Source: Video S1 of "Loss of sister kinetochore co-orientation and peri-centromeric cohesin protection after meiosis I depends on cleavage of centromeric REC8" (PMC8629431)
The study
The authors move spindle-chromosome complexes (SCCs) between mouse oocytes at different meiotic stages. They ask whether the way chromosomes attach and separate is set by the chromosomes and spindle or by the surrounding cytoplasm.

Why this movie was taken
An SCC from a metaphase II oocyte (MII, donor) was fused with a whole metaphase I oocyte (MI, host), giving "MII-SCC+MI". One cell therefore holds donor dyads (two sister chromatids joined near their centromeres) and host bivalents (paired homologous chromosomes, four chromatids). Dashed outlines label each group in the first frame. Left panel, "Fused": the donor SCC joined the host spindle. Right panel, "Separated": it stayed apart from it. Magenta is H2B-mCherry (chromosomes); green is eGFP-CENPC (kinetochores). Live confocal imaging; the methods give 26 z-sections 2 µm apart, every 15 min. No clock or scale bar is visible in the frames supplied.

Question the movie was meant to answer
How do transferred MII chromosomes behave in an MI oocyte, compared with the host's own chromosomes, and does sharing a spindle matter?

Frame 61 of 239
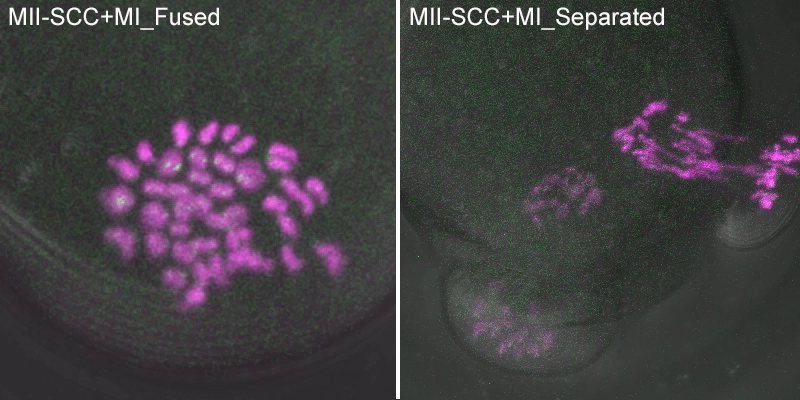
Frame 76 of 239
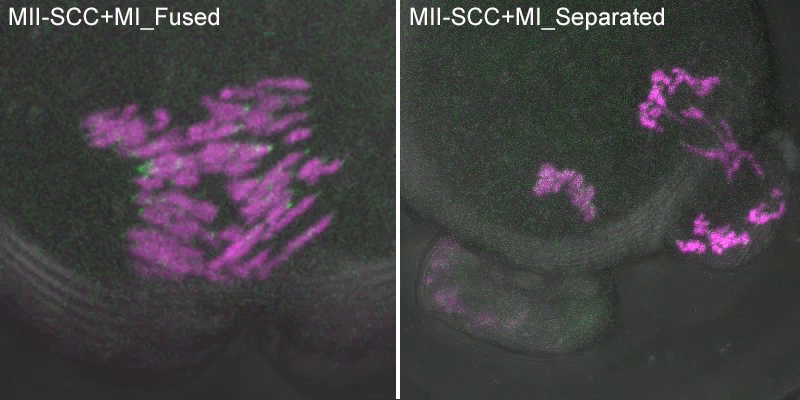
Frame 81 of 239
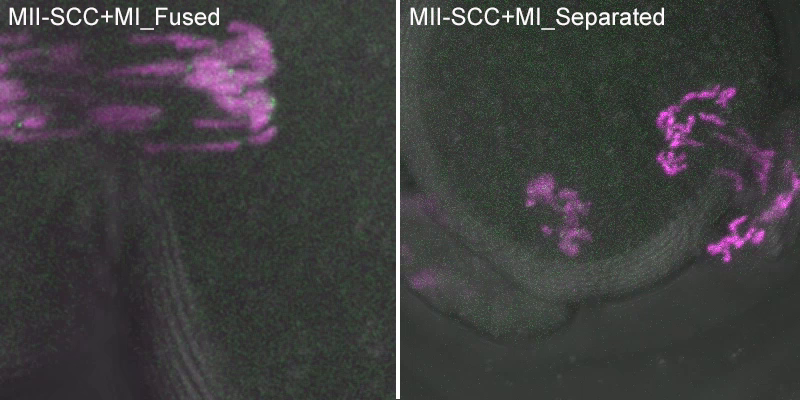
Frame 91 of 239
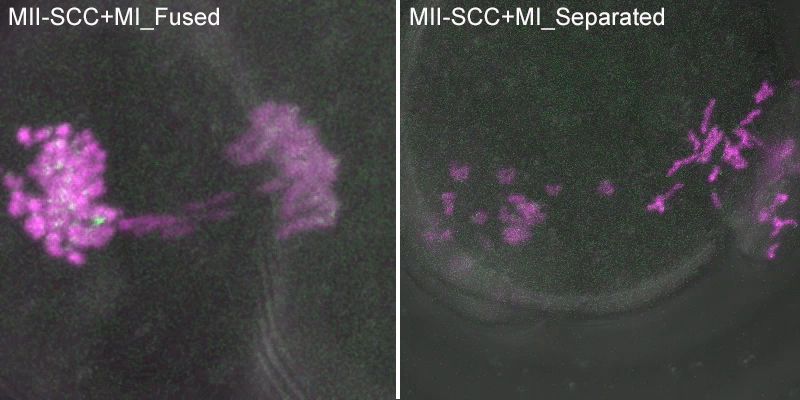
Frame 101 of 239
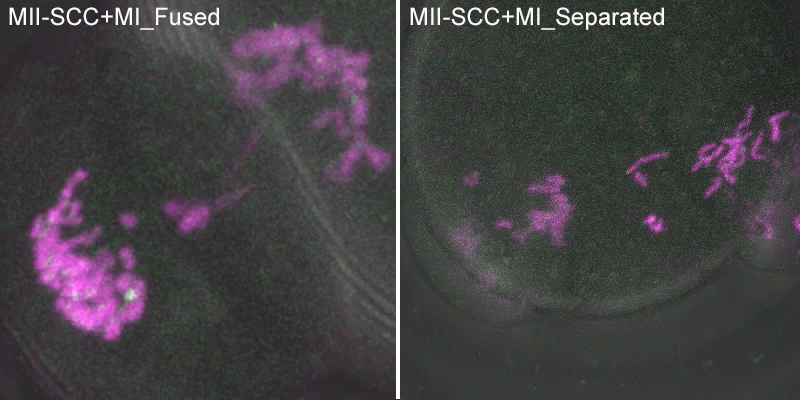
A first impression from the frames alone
Donor chromatin lags long after the host set has separated cleanly, despite a shared anaphase trigger. Seen: the host halves are clear of each other at frame 61 and stay so, while donor chromatin remains drawn out between its halves at 61, 68, 75-76 and 81, mostly clearing by 91. The slow step therefore appears local to the donor set, not set by anaphase timing in the cell. Inference: donor centromeric cohesin may still be partly protected in MI cytoplasm and yield slowly, or sister centromeres may be entangled, or kinetochores may be attached to both poles. Partial protection would mean that cytoplasm still affects the transferred chromosomes.

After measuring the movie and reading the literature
Transplanted egg chromosomes trail while host set separates
In the one mouse egg shown with two separate chromosome sets, both sets began to pull apart within the same 15 minutes, but strands of the transplanted set stayed stretched between its halves for at least 45 minutes while the host's own set was already cleanly divided.

One egg holds two chromosome sets dividing in one cytoplasm: host bivalents and transplanted meiosis II dyads. The reader saw the donor set trail. That is right, in 1 of 1 Separated oocyte. Each time point fills five frames, 15 min apart, and frame 71 matches Fig 1D at 570 min. Both sets are whole at frame 56 and in anaphase at 61, with their leading masses equally far apart (143 and 144 px). Yet the donor midzone holds 5-26% of donor signal over frames 63-78, while the host midzone holds 0-0.2%. Dimmer host threads should still have shown. At frame 83 two versions give about 10%, but a narrower strip gives 3%, so 45 min of lag is firm and an hour is likely.

The test that would settle the cause, an MII graft on its own spindle in MII cytoplasm, is not in these movies. What they offer is indirect. Dyads taken through meiosis I from the GV stage cleared in one time point (0.13 to 0), and dyads in a meiosis I cytoplast in two (0.09, 0.05, 0.007). Meiosis I cytoplasm therefore does not always delay sister separation, which weakens the reader's idea of partial protection without excluding it: the first case shares a spindle with host chromosomes, and the second comes from rescued mutant oocytes. In mmc8, a univalent graft with centromeric cohesin already cut trailed over seven time points (0.41 to 0.12) beside a clean host; the other two dividing grafts there did not. So a graft can trail for reasons local to itself, but need not.

A fault in attachment or alignment on the graft's own spindle fits best, with graft stress next. Neither is seen; no fibres or attachments are resolved. Against a special role for this configuration, repeatedly manipulated dyads in an activated egg also keep one lagging piece for about 50 min, and the Fused egg in the main movie shows a lasting bridge.

Normal eggs seldom do this: published imaging found laggards in 15% of 71 eggs and under 1% of chromosomes. The lag is heavier than usual but of a familiar kind.

The paper prints these strands uncommented and says disjunctions coincide; its plot scores entry only. There is no contradiction. The lesson is narrow: in this cell, a shared start was not a shared finish. Scoring all 13 such oocytes would show whether that is typical.

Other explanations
1) Partial cohesin protection by MI cytoplasm (first reader), about 8%. For: only the donor lags, in 1 of 1 oocyte. Against: MII dyads taken through MI from GV stage clear in one time point, and dyads in an MI cytoplast keep one thin thread for one time point and then clear: 2 of 2. Neither is decisive: in the first, dyads share a spindle with host chromosomes and cannot be told apart; in the second, dyads come from Separase-rescued oocytes and are alone.
2) Graft stress, crowding or the second cleavage furrow, about 22%. For: the unmanipulated host is clean; repeatedly manipulated mmc6 C2028S dyads also keep a lagging piece from 126 to 175 min in Fig S3C. Against: 2 of 3 dividing grafts in mmc8 clear with at most a brief laggard. The paper's MII-cytoplast control for timing carries no spindle.
3) Tangled or over-long chromatid arms, about 17%. For: thin threads and an X-shaped clump at frames 71-76. Against: dyads in mmc3, mmc4 and mmc5 clear quickly. DNA linkage is untested.
4) Brightness or projection artefact, about 3%. Against: intensity check at frames 68 and 73; threads persist across re-centred time points.

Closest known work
Nearest opened: PMC8629431 (source): the same oocyte; Fig 1D shows the strands and the text stresses coincidence. Left as new: only the measured persistence in one cell.
PMC6680117 (passages opened): live mouse MII eggs with the same markers; over 20% of attachments merotelic or lateral, laggards in 15% of 71 oocytes, under 1% of chromosomes. Same: chromatids left in the midzone at sister separation. Differs: no graft, no MI cytoplasm, far fewer laggards per set.
PMC13192740 (abstract only): excess cohesion causes lagging in anaphase I of juvenile mouse oocytes. Differs: bivalents, no transfer.
PMC8013787 (abstract only): deprotection at meiosis II needs APC/C, not kinetochore tension. Bears on rival 1; lagging not compared in the abstract.

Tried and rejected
Brightness hiding host threads: rejected at frames 68 and 73. Late donor trigger: rejected to within 15 min. Frames within a time point as independent samples: rejected, each is held for 5 frames. Midzone score at frame 88: discarded. First run of the measure on mmc8: invalid, its threshold was above most chromosome signal and the host run crashed; repeated with a local baseline, which then recovered the graft visible by eye. Using mmc6 +SEP as a dyad control: withdrawn, since by the text these had already disjoined in MI cytoplasm and are mainly single chromatids. mmc4 Separated: not scored, as one host half leaves the field; cytokinesis was blocked in activated eggs. mmc4 Fused frame 32 has a poor baseline (sd 47).

